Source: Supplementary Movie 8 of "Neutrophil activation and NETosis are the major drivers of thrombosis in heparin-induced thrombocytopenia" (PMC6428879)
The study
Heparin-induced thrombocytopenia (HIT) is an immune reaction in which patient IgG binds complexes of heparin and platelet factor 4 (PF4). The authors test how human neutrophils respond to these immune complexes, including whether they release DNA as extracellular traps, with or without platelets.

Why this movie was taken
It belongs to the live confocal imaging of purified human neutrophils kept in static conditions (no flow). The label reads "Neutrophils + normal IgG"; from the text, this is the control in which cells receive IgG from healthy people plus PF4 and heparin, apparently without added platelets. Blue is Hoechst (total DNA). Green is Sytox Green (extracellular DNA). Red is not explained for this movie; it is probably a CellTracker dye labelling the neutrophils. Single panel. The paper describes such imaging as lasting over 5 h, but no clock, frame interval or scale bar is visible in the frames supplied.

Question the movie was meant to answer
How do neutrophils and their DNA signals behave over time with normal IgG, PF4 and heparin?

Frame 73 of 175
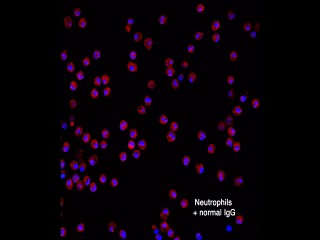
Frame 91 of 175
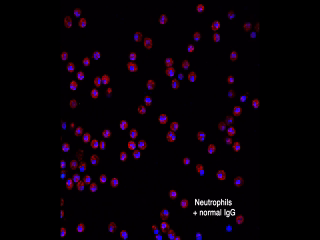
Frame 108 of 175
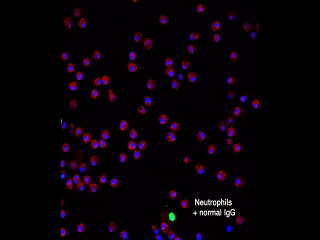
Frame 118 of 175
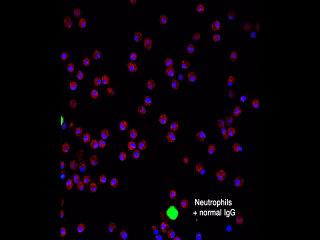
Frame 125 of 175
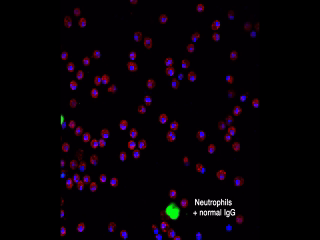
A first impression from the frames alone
The nucleus leaves through the cell flank while still compact, then decondenses outside the cell. Seen: at frame 104 Hoechst is still compact inside a dim cell. At 108 the Hoechst has left the cell body, and a smooth Sytox-positive oval lies against its flank. By 118 the oval has swollen to two or three times its area beside a persistent ghost. Established: in PMA-driven NETosis chromatin swells inside the cell before the membrane opens. Inference: expulsion and swelling appear in the reverse order here, as if the cell extrudes a nearly whole nucleus that unfolds only in the medium. This could be a distinct spontaneous route of DNA loss in unstimulated neutrophils. It could also be necrotic extrusion with late swelling, or intracellular swelling missed between images.

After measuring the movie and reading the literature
One dying neutrophil's DNA shifts out, then swells
In one neutrophil of a control movie, the nucleus was still compact when dye first reached its DNA beside the dimmed cell body, and most of its swelling came afterwards, the reverse of the usual textbook order.

What is missing comes first. No membrane, lamin, histone or elastase label exists here and images are minutes apart, so neither the claim that the nucleus lies outside the membrane nor any mechanism can be tested. The full sequence is resolved in 1 of 7 scorable releases (1 of 1 in Movie 8, 0 of 6 in Movie 7).

The event itself is real. One neutrophil keeps a small, eccentric nucleus, Hoechst half-max 12-20 pixels from frame 25 to 104, ordinary among 55 tracked objects. In the next distinct image, frame 108, it is gone and a Sytox-positive oval lies about 5 um away against a dim red remnant. The movie holds only 51 distinct images.

Hoechst in the oval is 27 and then 22 pixels in the first two Sytox-positive images, rising to 55 by frame 118. Sytox half-max grows from 39 to 113 and then 142 pixels. So much of the expansion followed membrane permeability. Three measurements temper this: the first Sytox area is twice the preceding Hoechst area, the Hoechst peak halves on arrival, and Hoechst area drops back to 24-25 pixels at frames 121-125, when signal is weak. Partial loosening before exit is possible.

Before release, the cell's red dye fell from 66 to 49. I infer leakage, but one of 55 objects dimmed more, and focus could contribute.

Elsewhere the pattern is rare. In Movie 7, five of six scorable releases start from faint, diffuse Hoechst; the sixth starts compact, but its Hoechst is dispersed by its first Sytox image. Movie 10 has one growing Sytox body without a cytoplasm label. Another Movie 8 cell keeps a displaced nucleus without Sytox.

The best account is lytic death with permeability before most chromatin expansion; a bleb is the main rival. A separate regulated route has no support. The passages read do not report the order; Figs 4 and 5 and Supp. Fig. 6 show none. Both 1 h neutrophil-alone panels of Supp. Fig. 6 register to Movie 8 and both 5 h panels to Movie 7, so the condition label needs checking. Nearest in print is the ionomycin sequence, porous first and DNA leak later (PMC5423591), against swelling first with PMA (PMC6138659). What remains new is one spontaneous-looking case with a compact, displaced nucleus.

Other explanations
1. Nucleus inside a plasma-membrane bleb at 108-111, not free: about 20%; nothing in the movie excludes it.
2. Swelling inside the cell missed between images: about 12%. Filling the cell (about 70 px) would require recompaction to 22-27 px Hoechst; a modest, up to twofold, pre-swelling is not excluded (Sytox 39 px versus Hoechst 20 px).
3. A different Sytox+ cell drifted in while the original left focus: about 5%. The old Hoechst vanishes in the same image and the oval carries Hoechst, while ghost and neighbours stay put.
4. Display artefact: about 3%. Saturation and codec ringing inflate Sytox size, but the early Hoechst areas, unsaturated, agree with compactness on arrival.
A regulated, distinct spontaneous NET route is a sub-case of the main reading, about 8%, with no molecular evidence.

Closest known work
Nearest: PMC5423591 (opened), time-lapse of human neutrophils: with PMA swelling comes first; with ionomycin the membrane is PI-porous within 15 min and DNA leaks later, Fig. 5 marking decondensation before versus after extrusion. Same: permeability before expansion. Left as new: one cell without ionophore, with a compact nucleus displaced beside a ghost, which the passages I read do not describe. It also notes spontaneous death in controls after 3 h.
PMC6138659 (opened): chromatin fills the cell, then rupture; opposite order.
PMC10418979 (opened): swelling first for PMA and A23187, then 'shoot' or 'cloud' release.
PMC5343011 (opened): membrane-disturbing peptides give NET-like structures within 5-10 min; different trigger.
PMC5996068 (opened): amoebae; decondensed before release.
PMC7132277: could not be opened.
PMC5529471: not opened, abstract only.

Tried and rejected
Pure compression or saturation artefact: rejected, early Hoechst shows compact arrival. Drifting neighbour: judged unlikely. Left-edge release in Movie 8: cut by the frame, not scorable. Movie 7 cell (70,217) as a second full case: withdrawn, because Hoechst is already dispersed at its first Sytox image. A Movie 7 event at (234,110) was dropped for crowding. A cell at (198,171) in Movie 8 has a nucleus off its red body without visible Sytox to the end, so displacement alone does not predict release. Pre-release red dimming as a specific predictor: not supported, another object dimmed more. Movie 7 as a continuation of the Movie 8 field: rejected (16 of 94 cells match).

